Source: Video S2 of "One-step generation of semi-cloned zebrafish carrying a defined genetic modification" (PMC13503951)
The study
The authors work on semi-cloning in zebrafish. They make haploid embryos by inactivating either the egg or the sperm genome with ultraviolet light before in vitro fertilization, isolate cells from them at the blastula stage, and inject single haploid cells into zebrafish oocytes in place of sperm. They test how donor cells and injection conditions affect the reconstructed embryos.

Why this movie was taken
It documents the micromanipulation procedure, intracytoplasmic haploid blastula cell injection, done with a piezo-impact pipette drive unit (standard in mouse cloning work). Another movie shows the same procedure with the conventional pneumatic system. The footage appears to be transmitted light with no fluorescent marker. It is a single view with black side borders; the field changes between dispersed cells with a pipette and part of a large egg. Many frames are repeats. Strain, haploid type (maternal or paternal), time interval and scale are not stated for this movie.

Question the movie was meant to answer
How is a haploid blastula cell handled and injected into an oocyte with the piezo system, and what visible effect does this have on the cell and the oocyte?

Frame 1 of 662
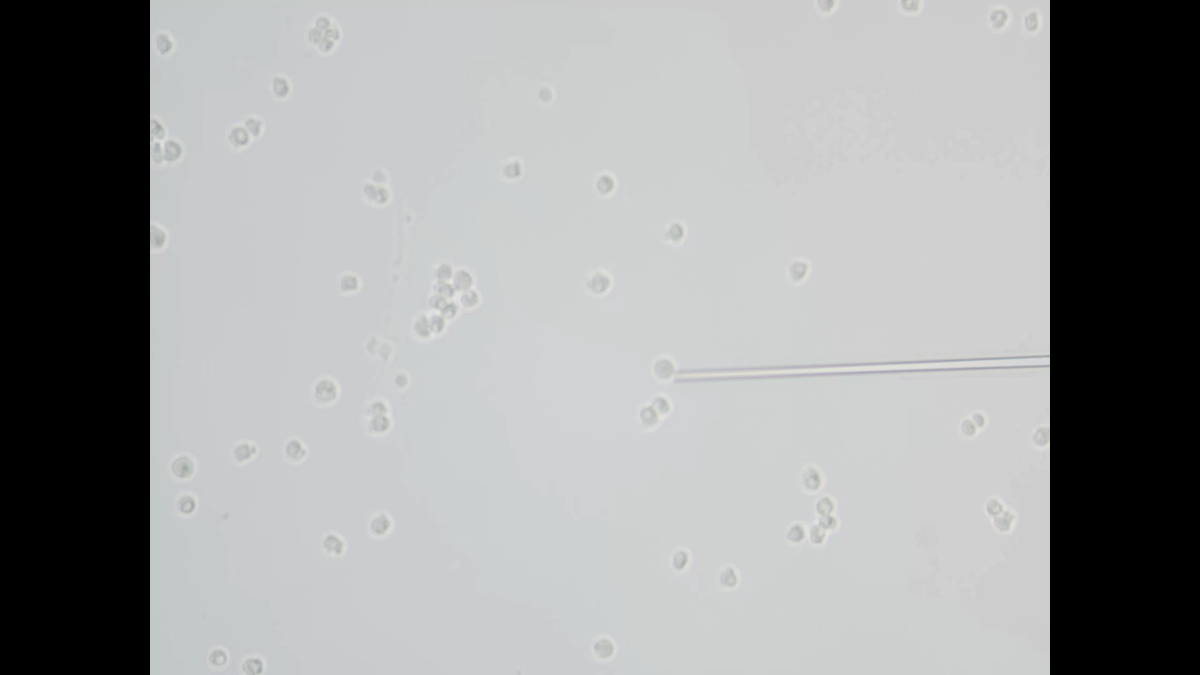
These are single haploid blastomeres, dissociated from zebrafish blastulae and waiting to serve as nuclear donors. Each carries one parental chromosome set in its nucleus, so placing one in an egg should stand in for the sperm's genome. It cannot replace everything a sperm does: a sperm normally fuses with the egg at the micropyle and delivers compact chromatin and centrioles, whereas an injected blastomere brings an interphase or mitotic nucleus, its own cytoplasm and a plasma membrane that probably has to be broken for the nucleus to meet egg cytoplasm. The piezo drive sends brief mechanical pulses down the pipette, which in mouse work help break membranes; the test here is how donor cell and egg withstand this.

At the start the donors look largely intact. Most are rounded and refractile, as expected once cell contacts are lost, while some remain in pairs or clusters, either incompletely separated or re-adhering. Several carry small bulges, probably blebs, which dissociated blastula cells commonly form, although fragments or damage are possible. Sizes vary, and ploidy cannot be read from this view. One smooth, round cell lies at the pipette mouth, still outside and undeformed; it is wider than the pipette, so entering would require it to squeeze and strain its cortex and membrane.

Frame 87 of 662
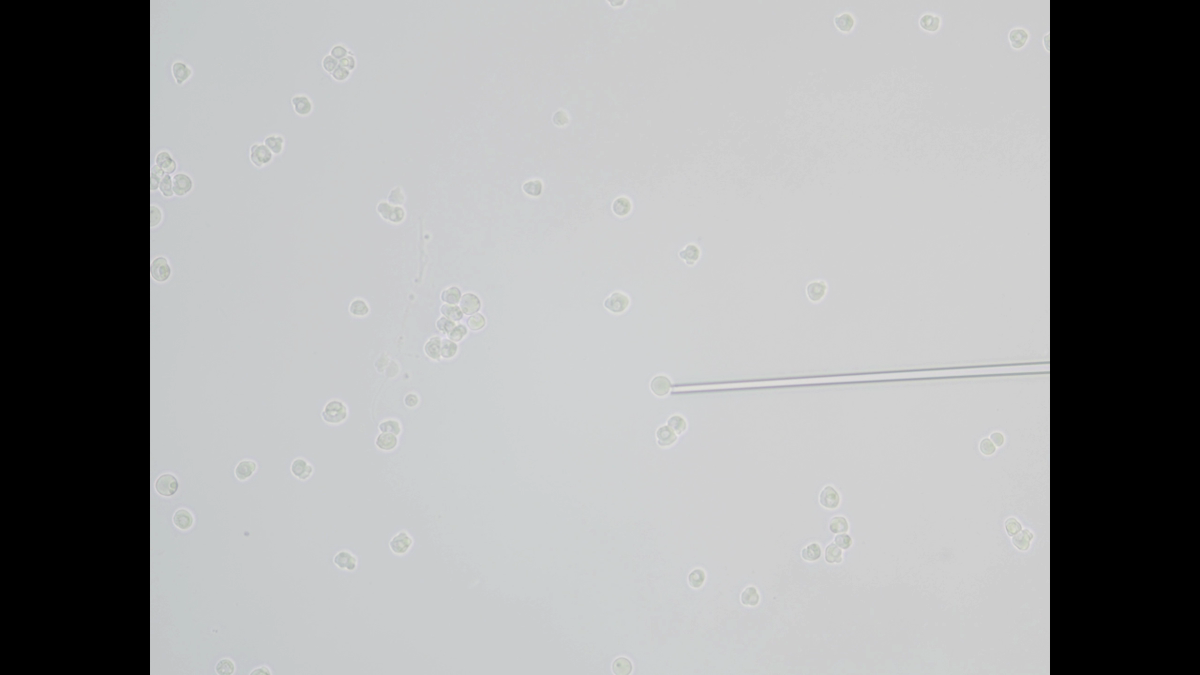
The blastomeres did not visibly change state; the operator refocused on them and brought the pipette mouth into line with the chosen donor. The cells shift together and keep their arrangement, so this is stage movement rather than migration. The donor now touches the mouth but stays round, with no tongue of cytoplasm drawn inside. Any suction is therefore still too weak to overcome its cortical tension, the pull of the actin-rich layer under the membrane that keeps a detached cell spherical.

Sharper focus corrects my earlier impression that most cells are simply rounded: many are lobed or carry a distinct bulge. These could be blebs, where membrane lifts from the cortex, or adhering fragments, and some inner round outlines may be nuclei. The donor is among the smoother cells, which probably makes it a good choice, since an intact cortex should better survive aspiration. Its viability and ploidy remain unknown from this view.

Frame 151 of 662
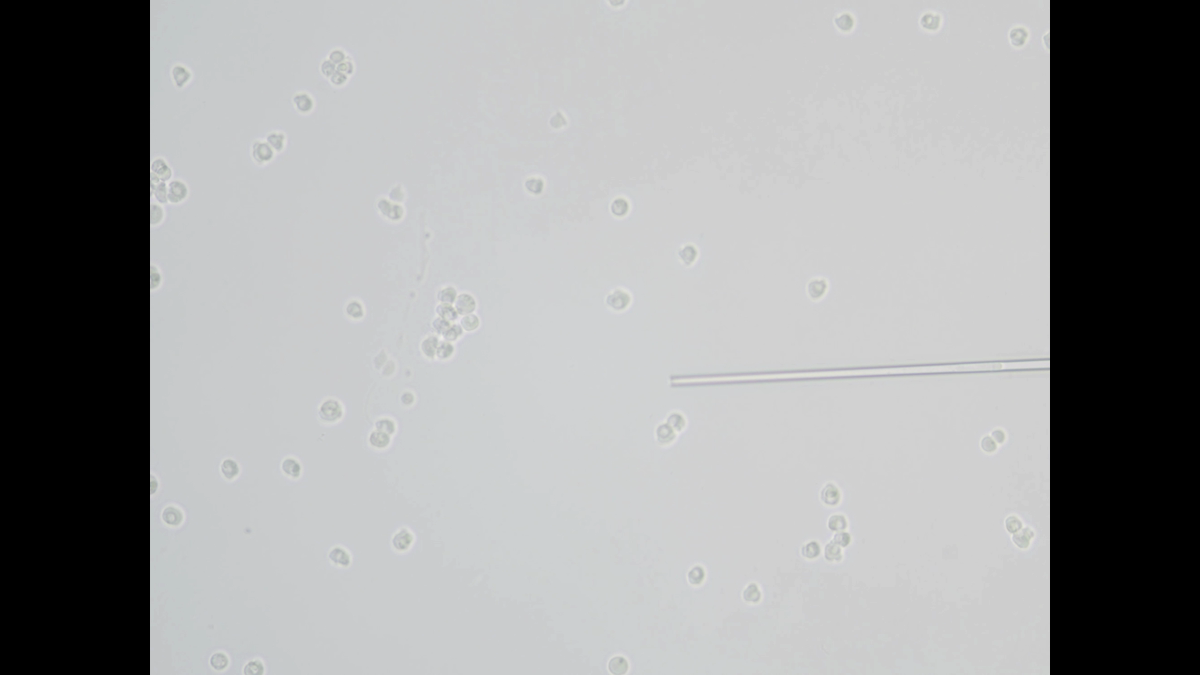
The chosen donor is drawn into the pipette in steps, and it visibly loses its shape on the way. First a tongue of the cell enters the bore and lengthens to about one cell diameter, while the part outside stays round but shrinks; the cell then holds there, so cortical tension still balances the suction. Next the outer part abruptly becomes notched and lopsided, and soon afterwards the whole cell is gone from the mouth. A drop-like cell held only by cortical tension should flow in smoothly, so the sudden collapse suggests that the cortex or membrane gave way. A piezo pulse could do this, but none can be identified.

The donor can then be followed up the lumen as a grainy plug more than two cell diameters long, with a sharp, rounded leading end. It slows and stops about sixteen cell diameters from the mouth, with small specks trailing behind it. The specks suggest that some material was shed, although most of the cell seems to have stayed together. In zebrafish nuclear transfer, operators check that the donor membrane has broken, because the nucleus must reach egg cytoplasm (PMC11684642); whether it broke here is likely but unproven.

The blastomere pair beside the mouth barely moved, so suction acted locally.

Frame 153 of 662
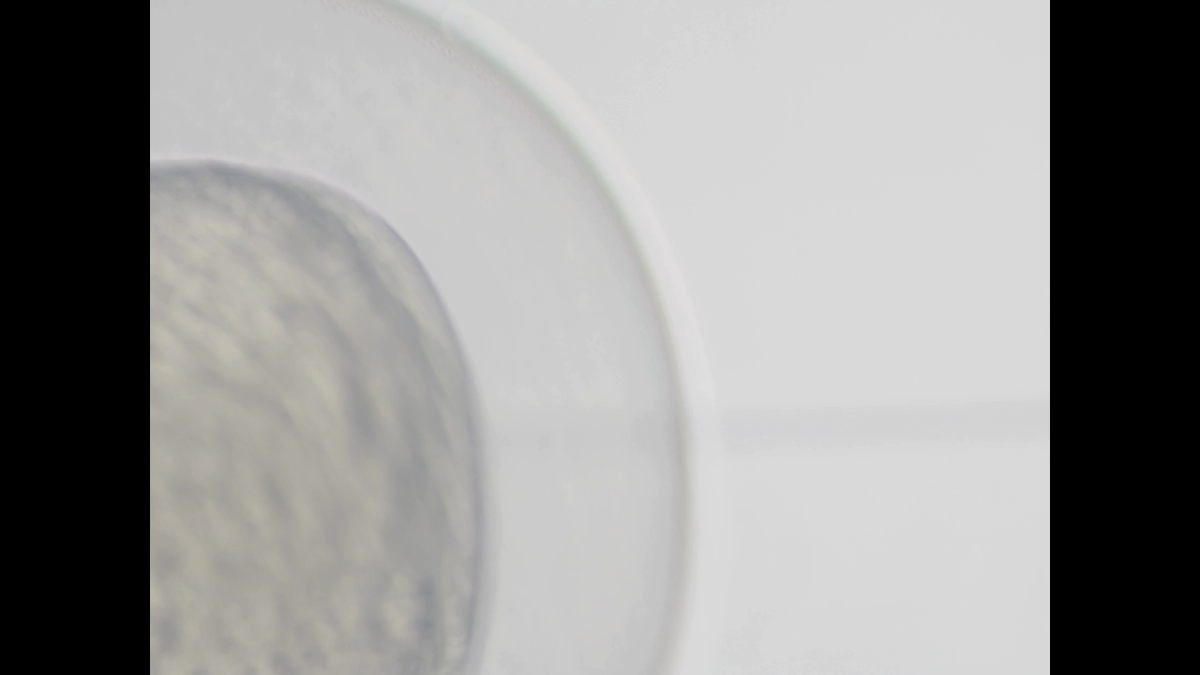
The recipient egg now comes into view. Its smooth surface encloses a yolk-rich interior mottled with light and dark streaks, probably yolk globules with clearer cytoplasm between them. A wide, clear space separates the egg from the outer envelope, almost certainly the chorion. In zebrafish, a chorion raised this far normally means the egg has been activated: a calcium wave triggers cortical granules to release their contents, which draw in water and lift the chorion. This egg has therefore probably begun activation without a sperm, which water contact alone can cause, though the activation itself was not filmed.

The footage cut abruptly from the donor cells, so the elapsed time is unknown. The pipette is a blurred shadow reaching toward the egg, out of the focal plane, so whether it has crossed the chorion or still holds the donor cannot be told. The egg surface shows no dent or leak, so there is no sign of injection yet.

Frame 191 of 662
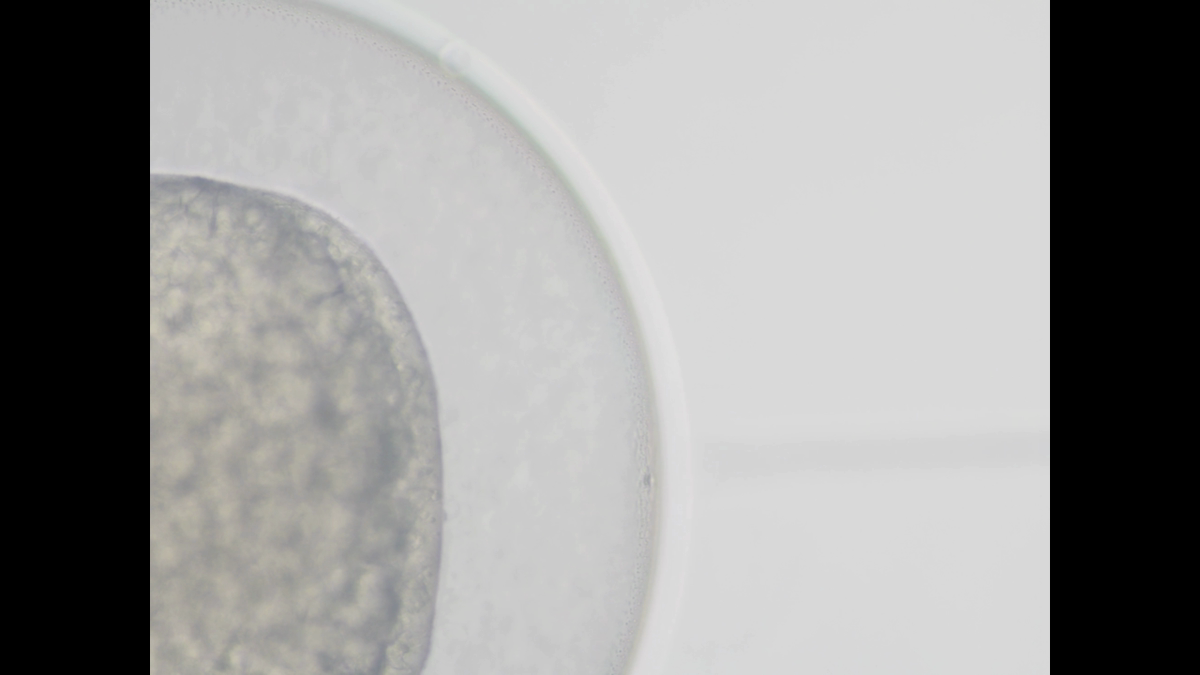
The egg has not been injected yet. It and its chorion are being brought into focus and lined up with the pipette, and they shift together without a dent, leak or visible puncture. The pipette's blurred shadow, which earlier overlapped the space around the egg, now ends just outside the chorion, so its tip probably never crossed it.

Sharper focus corrects my earlier reading of the interior: the streaks were largely blur. Rounded yolk globules fill most of the egg, bordered by a finer-grained rim that is probably peripheral cytoplasm. That layer matters because the donor nucleus needs cytoplasm, not yolk, to be remodelled. In activated zebrafish eggs, cytoplasm streams toward the animal pole and builds the blastodisc; I see no thick cap here, so activation may be early or that pole may lie elsewhere.

A tiny bump on the egg roughly faces a speck on the inner chorion. A polar body beneath the micropyle is possible, but debris is equally plausible.

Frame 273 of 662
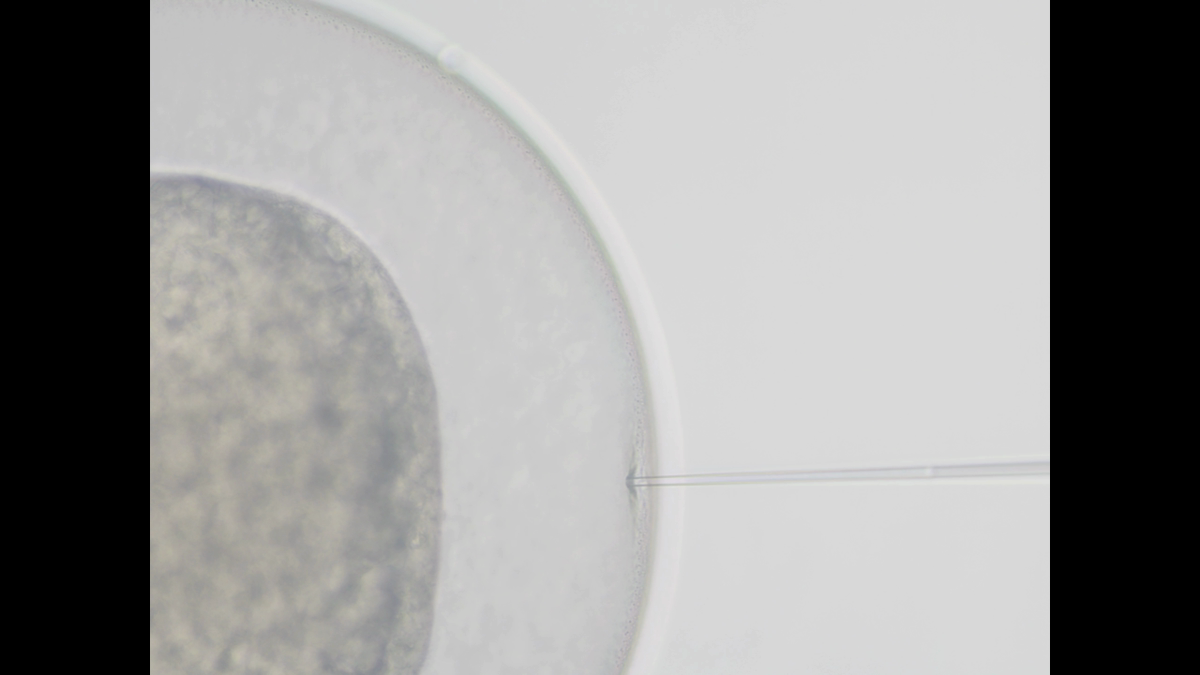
The egg's protective chorion is now under load, while the egg itself stays untouched. The pipette first came down into focus slightly to one side, then was moved onto the speck on the inner chorion. Its walls can now be followed across the chorion's thickness to a small, dark, tent-like point projecting inward. This deliberate aim strengthens my suggestion that the speck marks the micropyle, the channel through which a sperm normally reaches the egg, though it is not proof. A micropylar route would also direct the donor toward the animal-pole cytoplasm.

The chorion keeps its broad curve and yields only around the tip, so the load is local. The dark layer still bows over the pipette mouth, which favours stretched chorion over a completed puncture, and piezo pulses cannot be identified. The egg blurred only because focus moved to the pipette. A small pale mark in the lumen lies nearly as far from the mouth as the far end of the aspirated plug did, so it probably marks the donor; the donor's intactness is still unknown.

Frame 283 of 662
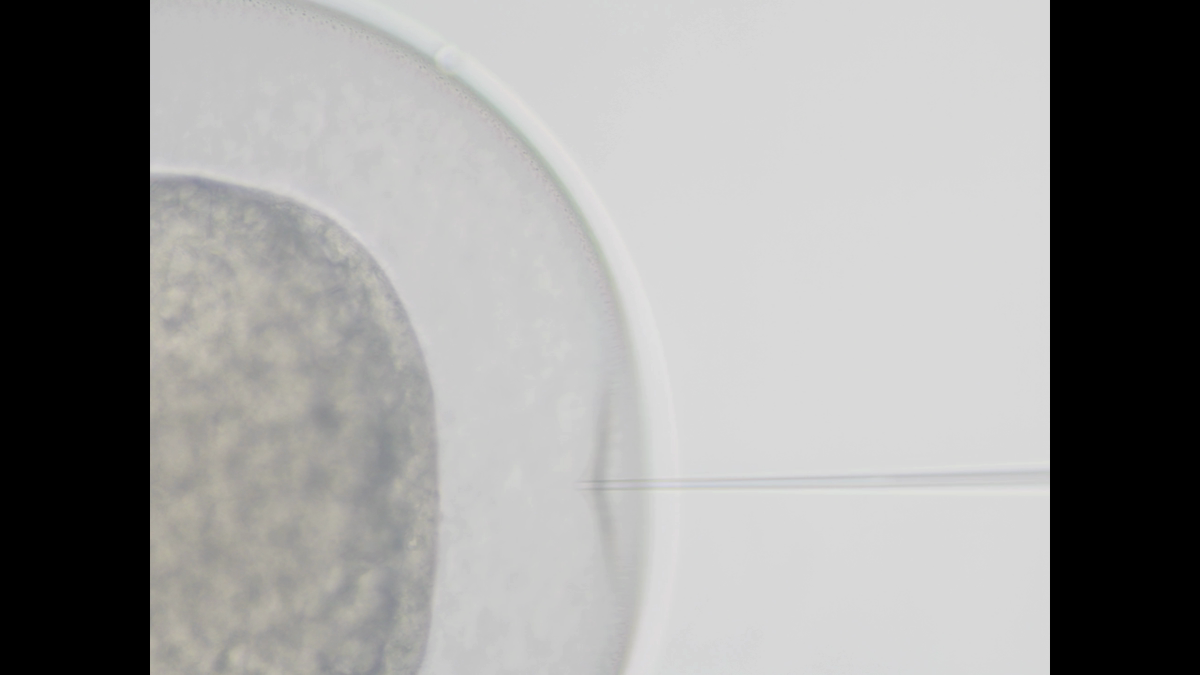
The chorion is resisting the pipette and stretching inward. After holding still briefly, the pipette advanced, and the small dark point became a broad, shallow tent spreading well to either side of the shaft. A free path through an open channel should not drag this much envelope along, so the micropyle reading is weakened but not excluded: the zebrafish micropyle narrows from a groove about 8 µm wide to a pit of about 3 µm (PMC11684642), where a wider pipette would jam. In activated fish eggs the chorion also hardens, which would spread the load this way.

The tip appears to extend slightly past the tent's apex, but blur leaves open whether it has pierced or only stretched the chorion. Egg and chorion moved away together very slightly, as expected if the push displaces both, though stage movement would look the same. The egg remains undented across the perivitelline space. The pale mark in the lumen is fainter because of defocus, but it has advanced with the glass and kept its distance from the mouth, so the probable donor is being held in place.

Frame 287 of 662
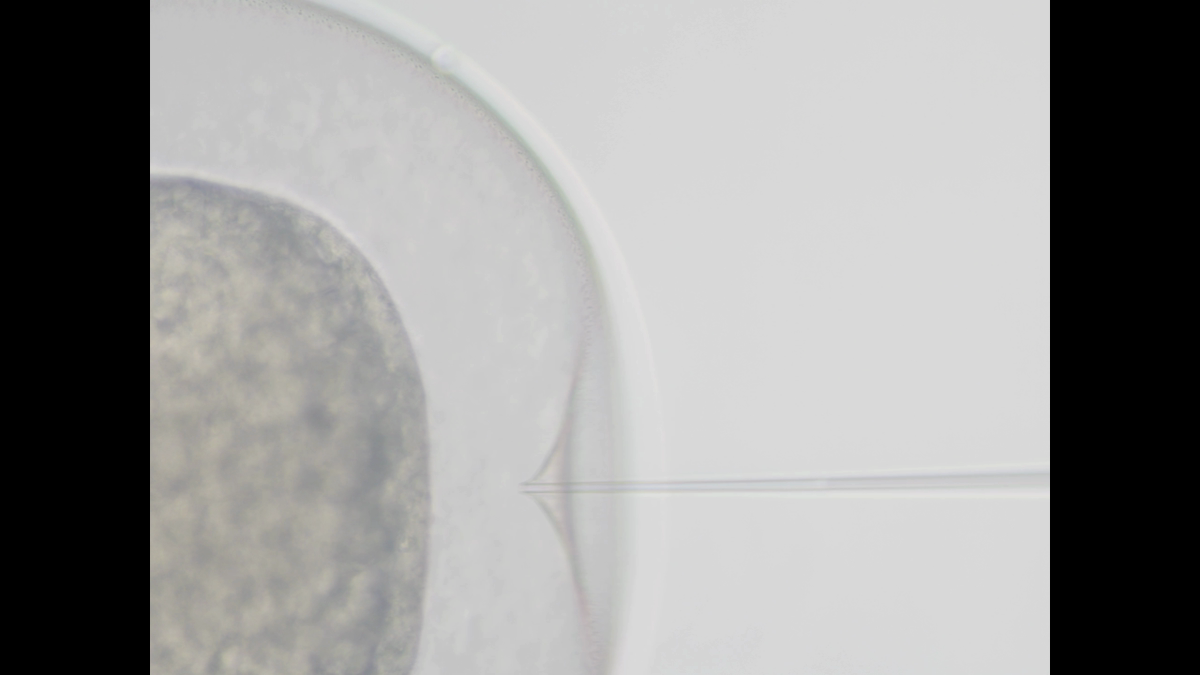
The chorion is still holding against the pipette and is now stretched into a deep, pointed cone. The tip has advanced well into the perivitelline space, yet the inner surface of the envelope follows it almost to the end, its curved flanks gripping the shaft. The flanks steepen toward the tip, as expected of a tough, elastic sheet loaded at one point. The chorion has also flattened on the pipette side while its distant part hardly moved, so this is true deformation, not just stage movement.

Such dragging further weakens the open-micropyle reading. The tip seems to protrude slightly beyond the apex, so it may have pierced the envelope with the chorion clinging to it, but no recoil shows that the tension has been released. Piezo pulses, meant to help break such barriers, cannot be identified here.

The egg's facing edge shifted slightly away without a local dent, perhaps pushed through the fluid. A faint mark in the lumen could be the donor or a fluid boundary; nothing has visibly been expelled.

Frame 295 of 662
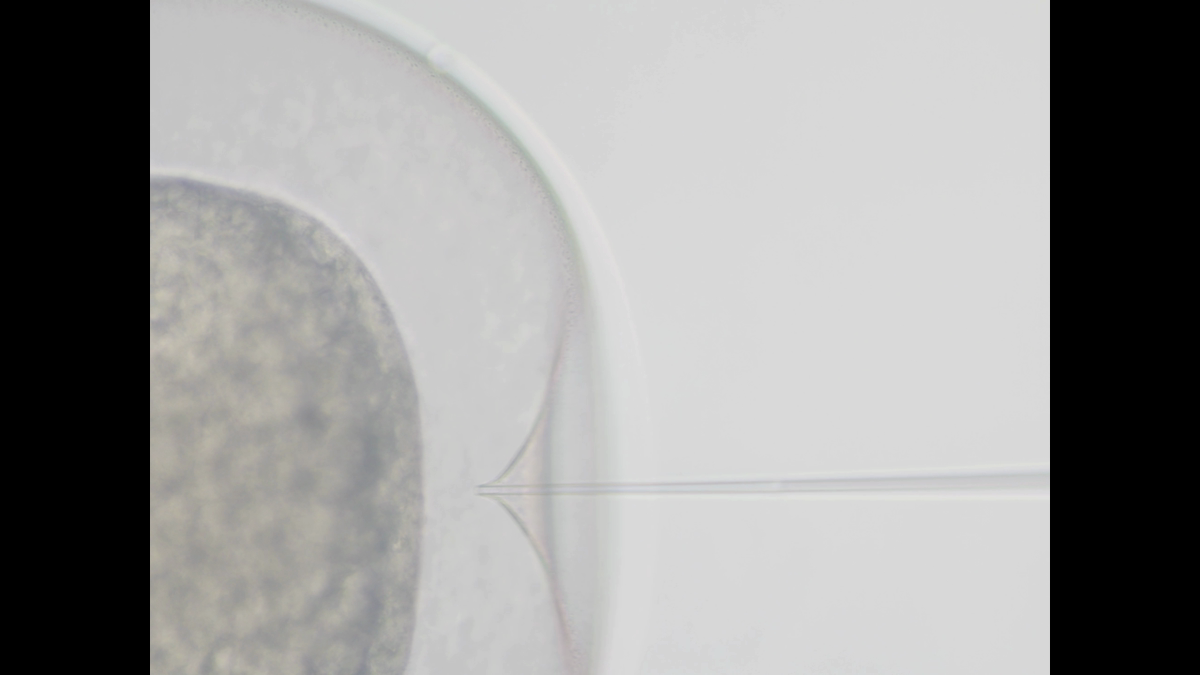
The chorion is still not letting the pipette through: it has been drawn into a deeper, wider cone, while more of the surrounding envelope flattens toward the egg. The tip has crossed about half of the gap that remained in front of the egg. The cone's flanks meet the shaft about one pipette width behind the mouth, much as before, so a little glass seems to protrude, but a thin sleeve of chorion stretched over the tip would look the same. With no recoil, the envelope is still storing the load elastically, as expected if it hardened after activation. Piezo pulses cannot be identified.

The egg's facing edge has again moved slightly away without a local dent, and its upper contour moved by about as much, so the egg is being displaced as a whole. Displaced perivitelline fluid is probably pushing it before any contact. The faint lumen mark advanced with the pipette, keeping its distance from the mouth, so the probable donor is being held rather than expelled.

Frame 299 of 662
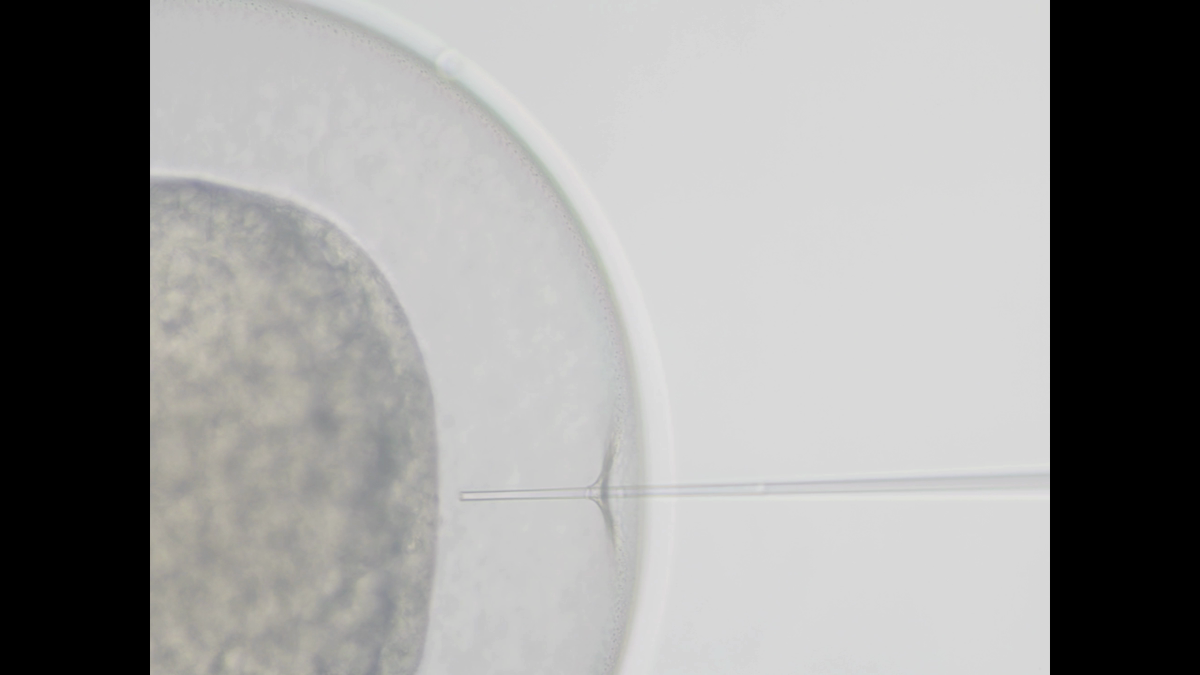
The chorion has given way: the pipette is through, and the stretched envelope has sprung back along its shaft. The deep cone has collapsed within four frames to a small collar, while a long stretch of bare pipette now lies in the perivitelline space. The flattened side has regained its curve, so most of the load was elastic, and the chorion recoiled farther than the tip advanced. The remaining collar suggests that the opening grips the glass tightly. Sudden release fits a new puncture, perhaps helped by a piezo pulse, but a tip jammed in a narrow micropyle and then slipping through would look similar.

The egg has moved back toward the pipette, slightly more than the distant chorion, as expected once the inward push is relieved. Its surface remains smooth and separated from the tip by a narrow gap, so the egg membrane is not yet loaded. The faint lumen mark kept its distance from the mouth; nothing has visibly been released.

